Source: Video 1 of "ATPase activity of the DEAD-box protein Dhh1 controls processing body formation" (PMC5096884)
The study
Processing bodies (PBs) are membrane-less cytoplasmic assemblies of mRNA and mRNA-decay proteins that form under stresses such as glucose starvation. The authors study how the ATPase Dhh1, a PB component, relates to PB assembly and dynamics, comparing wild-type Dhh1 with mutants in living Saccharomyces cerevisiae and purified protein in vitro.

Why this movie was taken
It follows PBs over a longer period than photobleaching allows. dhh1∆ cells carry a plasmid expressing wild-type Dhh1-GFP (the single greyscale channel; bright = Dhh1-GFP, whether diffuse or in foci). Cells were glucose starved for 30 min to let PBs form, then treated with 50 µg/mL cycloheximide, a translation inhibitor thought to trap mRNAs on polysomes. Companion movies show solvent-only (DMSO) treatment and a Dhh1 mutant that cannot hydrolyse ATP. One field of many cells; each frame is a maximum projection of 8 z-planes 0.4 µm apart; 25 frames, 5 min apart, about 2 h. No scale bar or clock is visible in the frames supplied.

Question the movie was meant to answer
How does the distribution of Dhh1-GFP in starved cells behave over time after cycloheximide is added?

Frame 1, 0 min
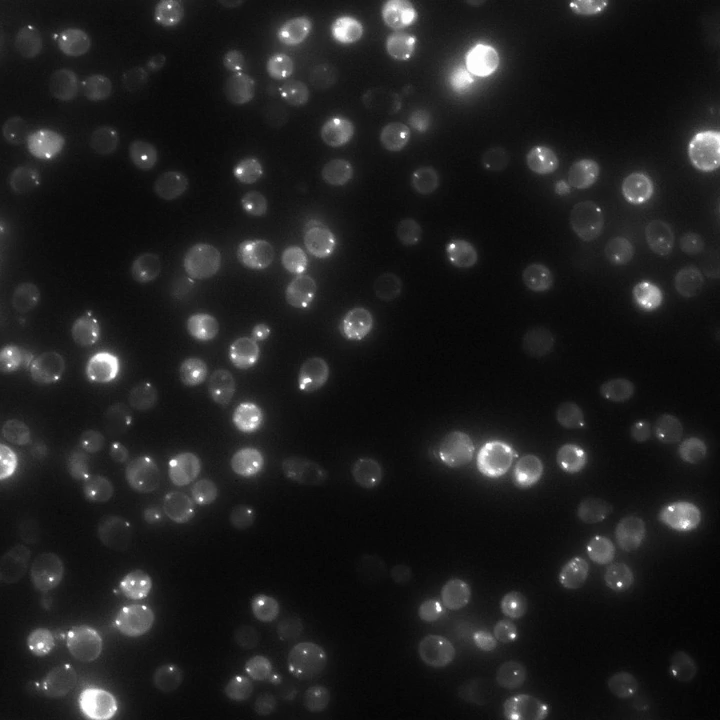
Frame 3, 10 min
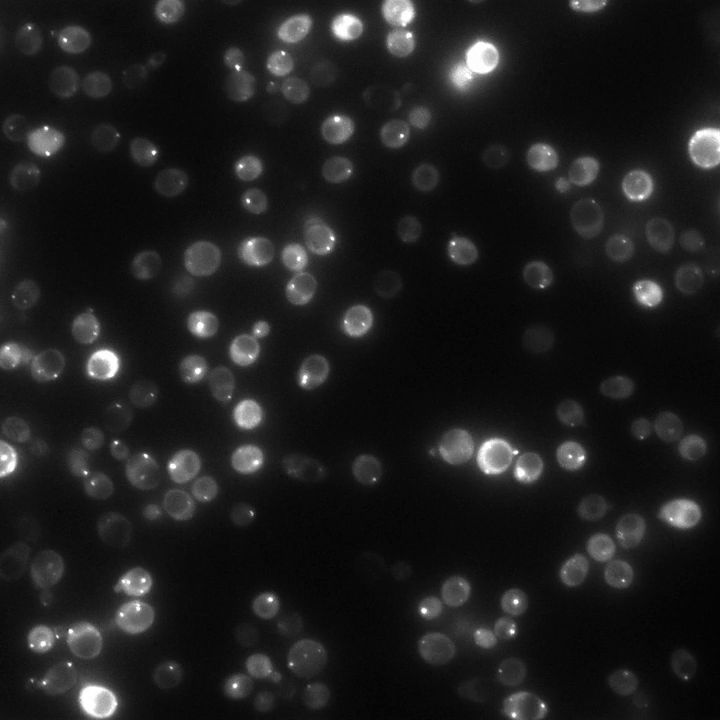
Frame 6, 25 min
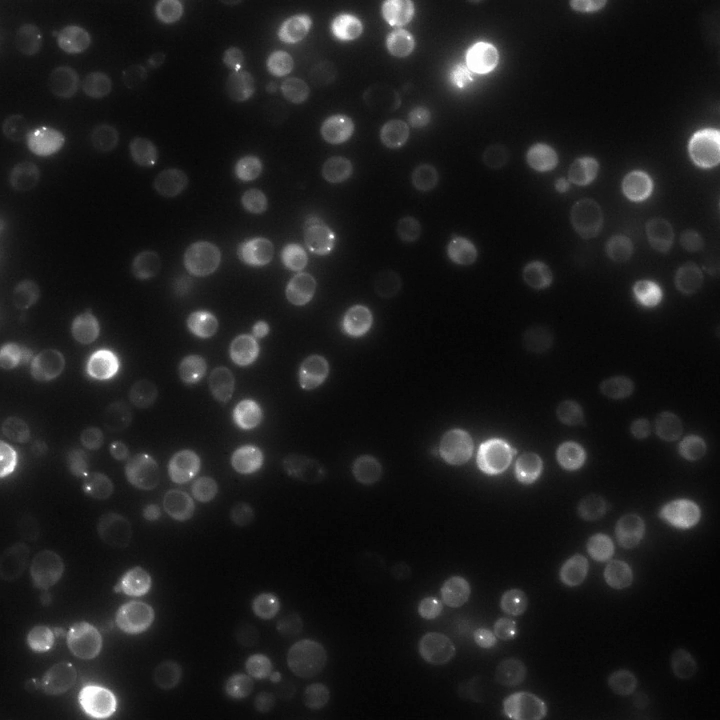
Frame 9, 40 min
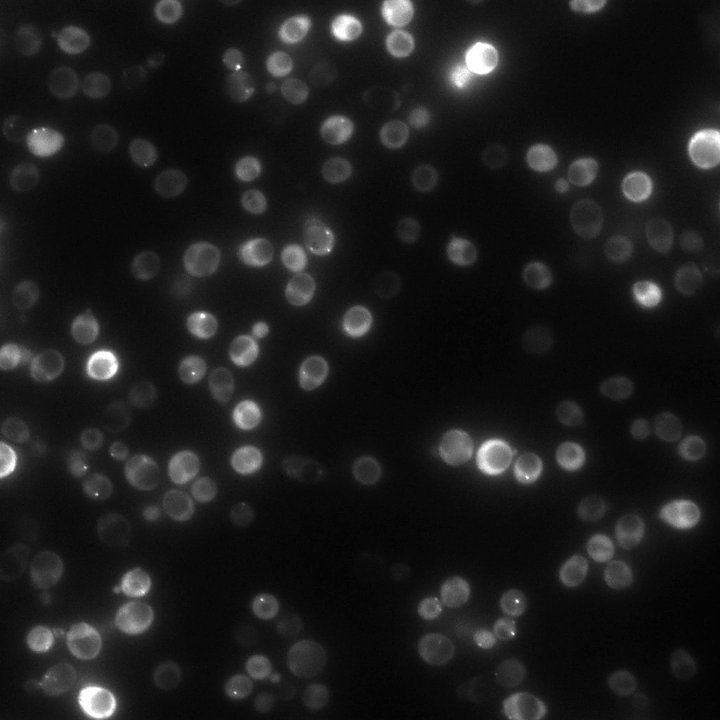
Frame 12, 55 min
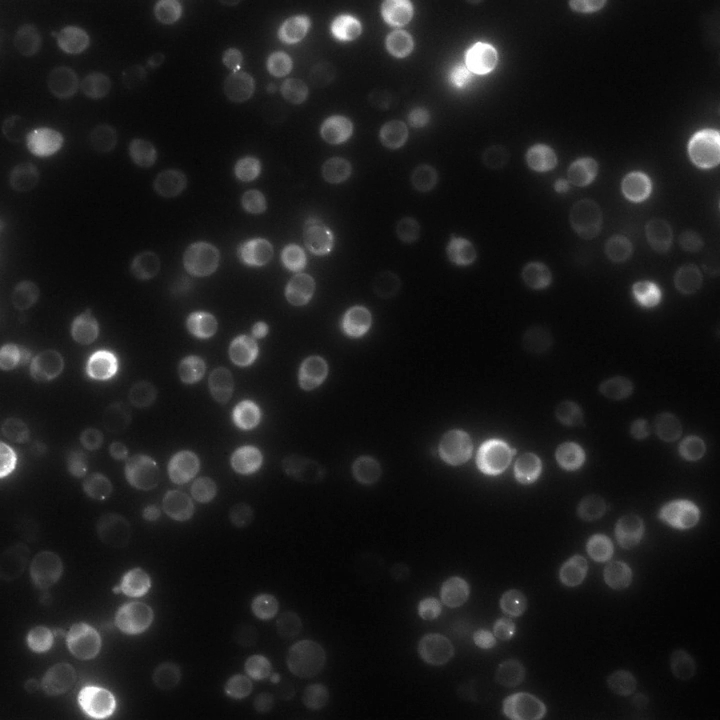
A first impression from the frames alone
One starved cell of ordinary brightness keeps two edge processing bodies through two hours of cycloheximide. Frames: two compact Dhh1-GFP bodies stay on the same side of this cell from the start to 120 min, while nearly all other cells, including adjacent ones, empty. The notes find its starting brightness ordinary, so Dhh1 level alone does not explain it. Inference: the cell may be low in ATP, take up little drug, be dying, or hold aged, less exchangeable bodies. The first two would spare any body in the cell, the last only these bodies, so the options are separable.

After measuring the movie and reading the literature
Drug-resistant bodies in one unusually still cell
In one starved yeast cell, protein-RNA bodies that dissolve in almost every other cell after a translation-blocking drug are still visible after two hours, and that cell's interior is unusually still, but most other still cells lost their bodies, so the cause is unknown.

Cycloheximide empties processing bodies from nearly all starved wild-type cells: strict foci fall from 160 to 7 across 138 objects, while DMSO keeps 194 of 210. One cell of ordinary brightness (62nd-73rd percentile) still has two edge foci at 120 min.

The cause cannot be tested here. There is no ATP, pH, viability, drug-entry or translation readout, and the one available test went against the obvious idea. This cell's interior is unusually still, yet of the 10 most static cells in the field, 7 began with clear foci and 6 of those 7 lost them.

The observation needs amending. The lower body is continuous, moving at most 1.02 px per step, but loses over half its strength. The upper spot jumps 6 px at 35 min and may be a replacement. A third body brightens from 15 min, peaks at 25-30 min and fades by about 100-110 min, so this cell can both grow and dissolve bodies. A few other cells keep foci late, though theirs shrink or wander.

Stillness is what stands out. With foci masked, the interior pattern correlates 0.99 over 60 min (rank 1 of 79, median 0.74) and 0.97 after band-pass filtering (rank 1 of 84). The cell also lost 39% of its signal against a typical 20%. A third test does not separate it from ordinary cells, pattern contrast inflates the index, a blurred neighbour overlaps, and some mutant cells without bodies are as still. Across cells, stillness relates to late foci only slightly (rho 0.26) and not in DMSO or the mutant. Still DMSO cells that keep foci exist, so poor drug entry stays possible.

I favour a dormant-like or dying cell, at about 45%, narrowly over a plain slow tail (35%).

The paper plots the residual few percent as a mean (Figure 3B) and shows bulk viability unaffected (Figure 3 supplement 1); passages read do not discuss persistent cells. Starvation or energy depletion stilling cytoplasm is established, and amyloid-like Lsm4 foci resist cycloheximide. What is new is a description of one cell, with no replicate: the one comparable mutant track was debris.

Deciding test: viability dye and ATP or pH sensor with interior tracking in many holdouts, then photobleaching of surviving bodies.

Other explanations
1. Slow tail of a broad disassembly distribution, about 35%. For: residual few percent in the paper's curve; other survivors shrink smoothly; the holdout's lower focus loses over half its strength and its third focus dissolves. Against: upper position is still 77% as strong at 120 min; unusual stillness would be coincidence.
2. Poor cycloheximide entry or action in this cell, about 12%. For: foci persist in DMSO, and still DMSO cells with retained foci exist (objects 154 and 111, lag-60 0.97; 8 of 218 foci give small-step tracks from 40 min). Against: a third body dissolved; typical DMSO foci move (median 3.08 px per step). DMSO interior stillness does not decide: median 0.80 in a check (26 cells), 0.65 in a check (44 cells).
3. Aged, less exchangeable bodies whatever the cell, about 5%. For: one body vanished while two sites kept theirs. Against: does not explain stillness; upper body may be a replacement. Exchange untested.
4. Autofluorescence, dead-cell aggregate or overlap, about 3%. For: single channel, overlapping neighbour. Against: third focus forms and dissolves; starting foci look ordinary.
Not supported: repeated frames or drift (all frames differ; sampled drift about 2 px); high Dhh1 level.

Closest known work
Nearest for the bodies: PMC5096884 (opened, source): residual foci are in its mean curve. Left as new: only the single-cell description of one holdout.
PMC4850707 (opened, passages): energy-depleted yeast lose organelle and particle mobility in a solid-like cytoplasm. Same: still interior. Differs: imposed, population-wide, not tied to cycloheximide-resistant bodies in passages read.
PMC4811765 (opened, passages): glucose starvation confines mRNPs and chromatin; low ATP or pH alone does not explain it. Differs: no drug holdouts in passages read.
PMC4522596 (opened, passages): cycloheximide dissolves starvation P-bodies but not amyloid-like Lsm4 assemblies. Differs: a prion-like state, not normal starved cells.
PMC5349021 (opened, passages): P-bodies more frequent in non-quiescent than quiescent stationary cells, so they vary with cell state. Differs: stationary phase, no drug.
PMC7568574 (not opened; abstract): ATP-dependent dissolution of stress-induced compartments; a lead only.

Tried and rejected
First focus detector (contrast >0.12) marked texture in almost every cell; replaced by thresholds 0.3-0.5, which follow the paper's fall and stay high in DMSO. Small-step tracking: from 40 min, 2 of 26 main-movie foci, this cell and (116, 590), which is a small bud, not a body; from 0 min, 1 of 160, at (152, 64) in one of the faintest objects. DMSO 4 of 210 and 8 of 218, so still foci are not peculiar to this cell. DQAD 1 of 56, debris. First/last correlation with shift search did not single out the holdout. A bullseye-like DQAD cell with an apparent late focus flickers and is not a stable holdout.

